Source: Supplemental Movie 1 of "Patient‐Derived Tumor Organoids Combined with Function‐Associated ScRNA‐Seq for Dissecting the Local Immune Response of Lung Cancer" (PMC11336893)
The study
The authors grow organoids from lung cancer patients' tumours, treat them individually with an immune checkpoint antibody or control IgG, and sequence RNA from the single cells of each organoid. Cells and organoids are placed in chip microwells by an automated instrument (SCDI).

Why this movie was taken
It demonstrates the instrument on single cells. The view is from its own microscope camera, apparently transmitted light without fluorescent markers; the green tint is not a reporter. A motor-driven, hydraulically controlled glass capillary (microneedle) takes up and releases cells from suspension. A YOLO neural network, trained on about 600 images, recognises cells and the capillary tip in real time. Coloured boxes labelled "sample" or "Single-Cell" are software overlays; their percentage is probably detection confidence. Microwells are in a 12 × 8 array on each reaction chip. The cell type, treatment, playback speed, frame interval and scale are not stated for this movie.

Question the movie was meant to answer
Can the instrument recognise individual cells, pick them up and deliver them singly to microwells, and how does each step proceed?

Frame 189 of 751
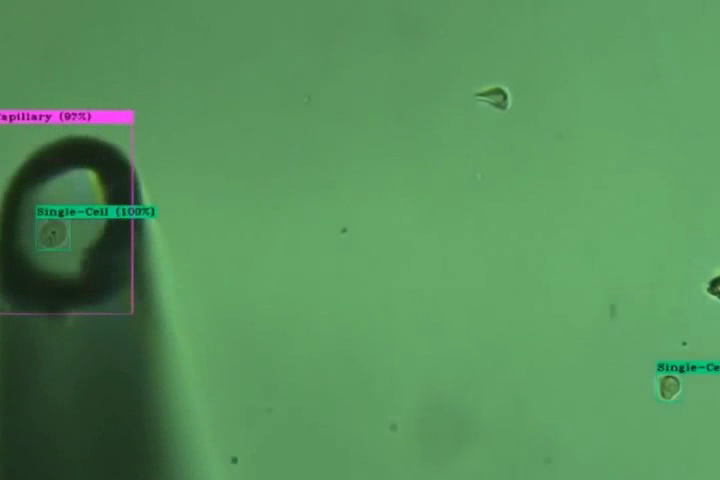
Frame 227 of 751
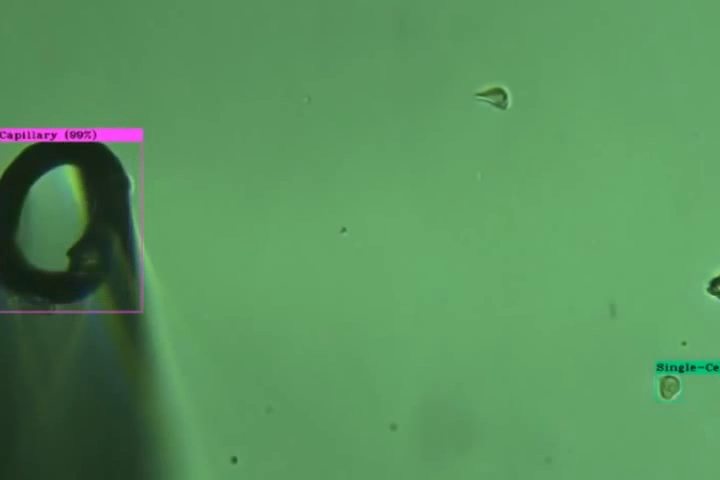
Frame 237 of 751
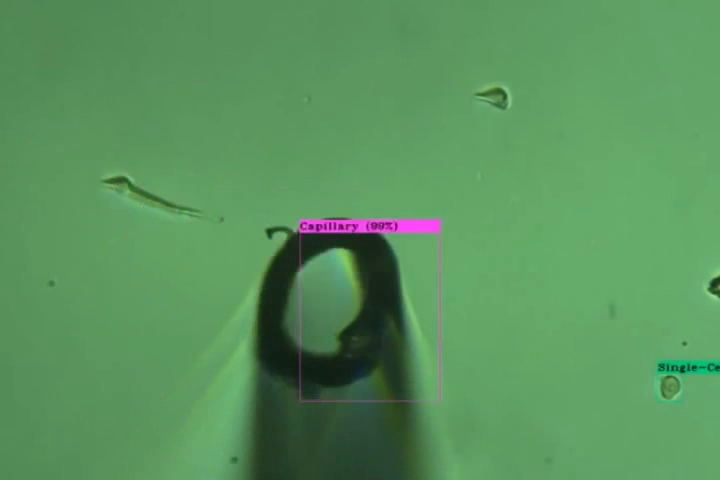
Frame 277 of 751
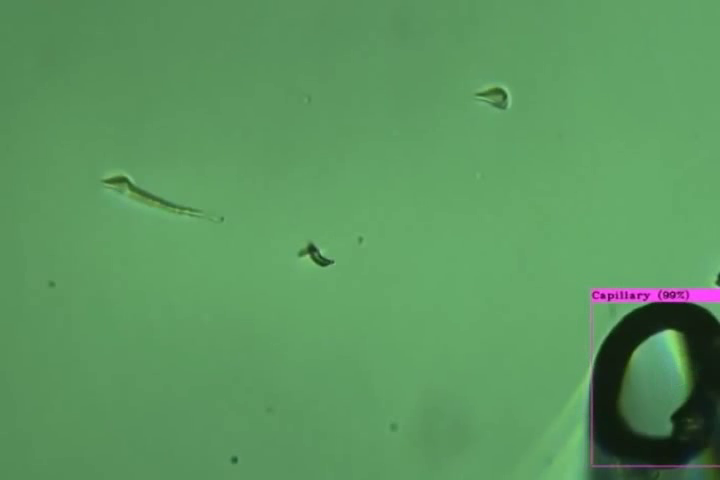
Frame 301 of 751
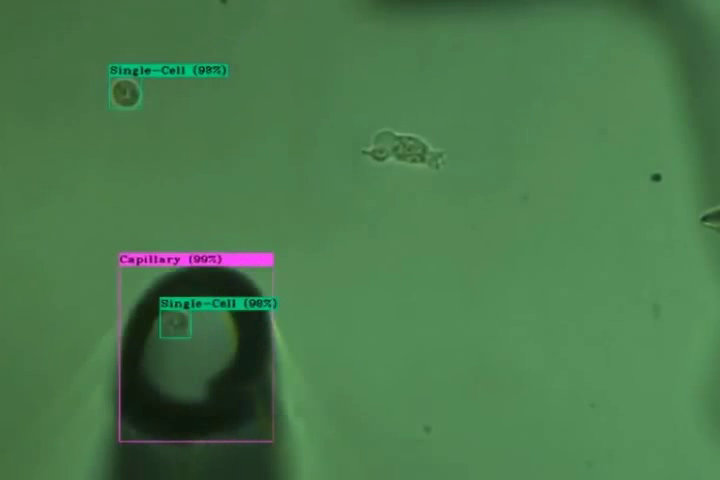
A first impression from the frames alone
Two dish marks appear under what looks like the same point of the capillary rim. Seen: in the second field a small bulge shows at the upper outer rim while the tip is seated (215, 227), and a tapered track starts there once the tip slides away (236, 258). In the third field a small crescent-edged body is uncovered at 343 where the outer rim had pressed at 322. Compared with the tip centre, both marks sit at nearly the same offset, on the same side of the rim. The dish was clear at both sites beforehand. Inference: one low or chipped point on the glass probably touches the dish at each seating and leaves a mark, by gouging it or depositing material. This would make the marks a repeatable tool defect and not two unrelated accidents. A cell under that point could be crushed and shed RNA. It is not described in the background.

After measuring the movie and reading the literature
One rim point of picking needle marks floor
In two pickups by one glass cell-picking needle, nearly the same point of its rim left a fresh mark on the floor, once a long tapered track with a curled fragment and once a small spot, as if that point touches and scrapes the surface; four earlier pickups in another field left none.

What cannot be tested comes first: there is no side view of the needle, no depth or material measurement and no repeat on a clean surface. The cause is therefore inferred.

A robot picks cells with a pulled glass capillary. In two pickup fields the floor carries a new mark after the tip leaves: 2 of 2 uncovered seatings of this notched tip. Both sites were blank before (contrast 1.5 and 1.0-1.3 grey levels, then about 26 and 16).

The first reader proposed a shared rim point, and the pixels support it. With the tip registered between fields (correlation 0.974), the rim bulge in field 2, read by eye, and the mark in field 3 agree within about 7 px on a 147-px rim. Carried along the field-2 tip motion, the field-3 point follows the track, never more than 8 px from it between frames 227 and 229. Only 3.4% of rim pixels do as well, although this test was devised after seeing the match. The bulge appears as the tip settles.

The shapes differ for a plausible reason. Leaving field 2 the tip stays near focus, so it was probably dragged; leaving field 3 it defocuses, so it was lifted. The drag also leaves a curled fragment that looks like a shaving. The chip is polystyrene, but the filmed vessel is not named, and a smeared deposit remains about a one-in-four possibility.

Several results go against a broad claim. Four vacated sites in field 1 show no mark, 0 of 4, in a test that recovered an injected half-scale mark 119 times in 120; about a quarter of each area was masked, and whether that is the same capillary is unknown. No bulge shows while seated in field 3. The track stops although the tip travels on nearly in focus. Two other seatings are untestable. So "a mark at each seating" is not established; two marks under one rim point are. No cell was seen at either contact site, so crushing and shed RNA are speculation.

The searched text, Figures 1 and 2 and Figures S1-S3 mention no floor contact or tip wear. The nearest paper opened, PMC2958835, finds the floor by deliberate contact and then works 30 µm above it. The other movies do not test the point. This is a real but modest engineering fault with no demonstrated biological effect.

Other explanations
1) Deposit from the rim (dried medium, protein, debris), smeared in field 2 and dabbed in field 3: about 25%. For: shared rim point, loose fragment, track that runs out. Against: bulge only on seating, two-edged groove-like track. Not excluded.
2) Unrelated accidents or settling debris: about 4%. Against: registration, path match (3.4% of rim pixels as good), static field-3 mark.
3) Crushed cell remains: about 3%. Against: no cell at either site beforehand.
4) Overlay, compression or splice artefact: below 2%. Against: both marks persist for tens of frames within an uncut field.

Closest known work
PMC2958835 (opened, passages), nearest: robotic glass micropipette finds the substrate by vision-based contact detection, then works 30 µm above it. Same: glass tip, contact with the floor, single cells. Differs: deliberate contact for calibration; no gouge or fixed rim point in the passages read.
PMC9414171 (opened, passages): oocyte robot, contact detection then 25 µm above the dish; same difference.
PMC6189902 (abstract only): deliberate substrate contact to make droplets.
PMC12723282 (abstract only): deliberate scratch assays.
Left as new: only the documented instance of two marks under one rim point during picking. That glass can scratch plastic is general knowledge.

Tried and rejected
Third mark in field 3: the tip shifts only about 8 px after the second pickup, so the site stays covered; no bulge there. Second field-2 seating: predicted contact x about 735, outside the 720-px frame. Field 1: an automatic search for seatings returned none. A before/after test at 4 sites then flagged 4-5 blobs per site; by eye in the crops these are borders of vanished cells and labels or shifted debris, and the later floor is clear. Microwell frames use a rounder tip and show no comparable mark on viewing. First field-3 'before' SD was spoiled by a label and replaced. Automatic bulge segmentation failed, so its position is by eye. Older wedge marks in field 2 resemble the track head; their origin is unknown.

